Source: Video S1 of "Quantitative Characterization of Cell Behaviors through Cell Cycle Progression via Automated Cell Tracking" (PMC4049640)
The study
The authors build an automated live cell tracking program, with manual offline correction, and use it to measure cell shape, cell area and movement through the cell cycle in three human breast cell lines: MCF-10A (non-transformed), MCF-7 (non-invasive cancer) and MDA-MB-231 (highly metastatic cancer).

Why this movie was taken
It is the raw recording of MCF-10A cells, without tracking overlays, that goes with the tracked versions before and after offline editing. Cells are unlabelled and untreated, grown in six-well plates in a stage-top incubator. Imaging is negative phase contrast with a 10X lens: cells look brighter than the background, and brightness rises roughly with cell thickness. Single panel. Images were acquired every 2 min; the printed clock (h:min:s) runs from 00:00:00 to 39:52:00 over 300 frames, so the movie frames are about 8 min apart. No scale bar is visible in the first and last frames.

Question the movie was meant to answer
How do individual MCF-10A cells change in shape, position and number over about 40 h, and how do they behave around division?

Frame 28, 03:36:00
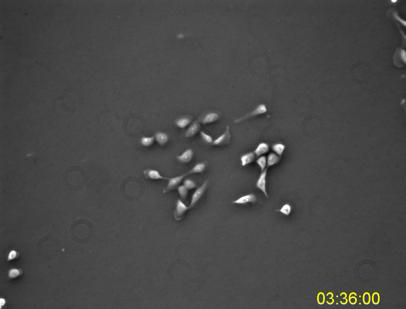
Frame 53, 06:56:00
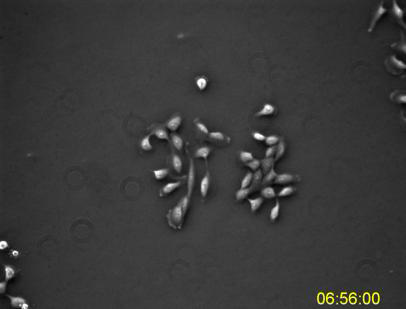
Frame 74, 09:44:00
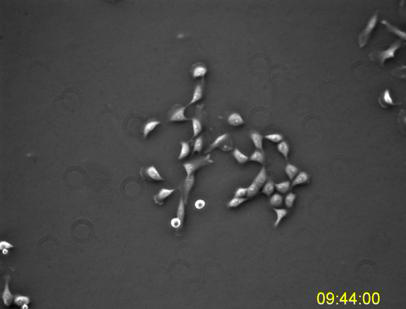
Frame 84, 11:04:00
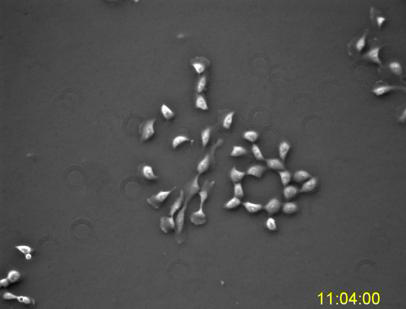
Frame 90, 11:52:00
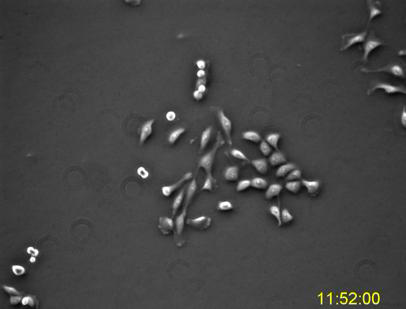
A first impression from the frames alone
Cycle and mitotic times both look short for MCF-10A: fast cells or a clock calibration problem. Seen: the island divides at about 04:00-05:36 and again from about 14:00. The smaller group's waves are spaced similarly, and mitotic cells stay round only about 16-24 min before splitting. Growth from about 20 to about 240 cells implies a doubling near 11 h, although immigration inflates it. Established: MCF-10A populations are usually reported to double in well over half a day, often close to a day. Inference: either these cells cycle unusually fast at low density with ample growth factor, or the printed interval understates real time, since a clock error would shorten both measures together. The background cannot separate these. It matters for any speed or cycle length taken from this movie.

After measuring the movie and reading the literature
Fast-dividing breast cells; the printed clock agrees
By this movie's own clock, 117 of 119 traced MCF-10A cell cycles took under 16 hours (typically about 12) and cells stayed round only about 20 minutes before splitting, which the paper's own family trees already plot; no independent timer was available to prove the clock right.

The deciding test, raw timestamps or an independent timer, could not be run. What follows holds on the printed clock, for one recording.

The observation stands. I read 119 complete birth-to-division branches from the authors' corrected lineage tree (Fig 7D). The median cycle is 11.7 h; 92 of 119 take 13 h or less and 117 of 119 under 16 h, with two near 20 h. The authors count 128, so about nine went unread, and cells undivided at 40 h are excluded; a few had already run 14-17 h. The sample therefore leans short. Generation 2, which this hardly affects, still has a median of 12.3 h, so the first reader's 10-11 h is slightly low. Cell number rises from about 20 to 213 (Fig S1A), a doubling time of 11.7 h. Lineage branches exclude immigration and agree. I could not verify a full cycle independently in the raw movie. Mitoses I could: 24 of 24 divisions with visible onset were round for four frames or fewer, mostly two or three, or 16-24 min.

The reader offered fast cells or a slow clock. The clock is internally consistent at 8.0 min per frame. The one division checked, shown in Fig 6A at 728-749 min, is the same round cell in movie frames 92-94, split by frame 95. This excludes an export error, not a wrong acquisition interval shared by every figure.

A better test is whether other lines in the study look fast. They do not, though on one cell per line. Fig 6 gives round-to-split times of about 21 min for MCF-10A, at least about 51 for MCF-7 and about 38 for MDA-MB-231. If the quarter-trajectory rule was applied in Fig 13, cycles are about 13, 26 and 23 h; the last two are ordinary. A universal clock error is therefore unlikely. An error confined to the MCF-10A sessions is not excluded: at 1.5 times it would bring both cycle and mitosis to common values. It would have to recur in the duplicate experiment, which the authors call similar.

I put genuinely fast growth at about 85%. Elsewhere MCF10A made about twice the doublings of MDA-MB-231 (4.4 versus 2.2, my arithmetic), without an absolute time recovered. Seen: the durations on the printed clock. Inferred: that the clock is right. Untested: stage temperature, cell identity and the cause of fast growth.

The source paper already plots this result and remarks on the high division rate. It is a caution for anyone taking rates from this movie, not a new finding.

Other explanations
A. Interval error confined to the MCF-10A sessions (true step about 1.4-1.6 times nominal): about 10%. For: shortens cycle and mitosis together and would bring both to common values (about 17 h and 30 min). Against: it must recur in the duplicate experiment and be absent from the other lines. Not excluded.
B. Interval error common to all recordings: about 4%. Against: at 1.5 times it would make the inferred MCF-7 and MDA-MB-231 cycles about 39 and 34 h, longer than usual though not impossible; this rests on one cell per line.
C. Overlay or export error in Video S1 only: about 1%. Against: the Fig 6 division falls at the predicted frame.
D. Apparent shortness from immigration or from counting different cells: rejected as the main cause, since single-cell branches have a median of 11.7 h. Selection by the 40-h limit does bias the values short, but generation 2, little affected, is still 12.3 h.
E. Warm stage, or a fast, drifted or mislabelled sub-line: these are sub-causes of genuinely fast cycling, inside the 85%. Temperature is 'controlled' with no value in the passage read. Untested.

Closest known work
Nearest: PMC4049640 (source, opened). Same cells; Fig 7D already shows the cycles measured here. What is left as new is only the numerical summary and the internal clock cross-check, not a biological finding.
Next: PMC13251996 (LFCT benchmark, opened by passages). MCF10A grows from about 3 to about 65 cells, MDA-MB-231 from about 11 to about 50, i.e. about 4.4 versus 2.2 doublings (my arithmetic). Same: MCF10A outgrows MDA-MB-231, about twofold. Different: no cycle length in the passages read, and the recording length was cut off, so there is no absolute comparison.
PMC4479605 (MCF10A tracking, opened): no usable cycle length in the passages found.
PMC5732777 (opened): control HeLa NEBD-to-anaphase 33-42 min, longer than the round phase here; different cell and measure.
PMC9546874 (MCF-10A CDK reporters, opened): no intermitotic time in the passages found.
PMC6423720 (human phase durations): seen in search only.
The usual 16-24 h MCF-10A figure is from memory and unconfirmed.

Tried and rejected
Brightness-threshold blob counting: too many interphase cells crossed the threshold, so the counts were not used. The automatic round-cell linker also picked up many interphase cells (19 of 48 sampled runs were divisions by eye); only those were used. Following a cell from birth to division by eye in the raw movie was ambiguous in the crowded chain, so no cycle length was verified independently of the authors' corrected lineages. Literature searches gave no directly comparable MCF-10A intermitotic time.

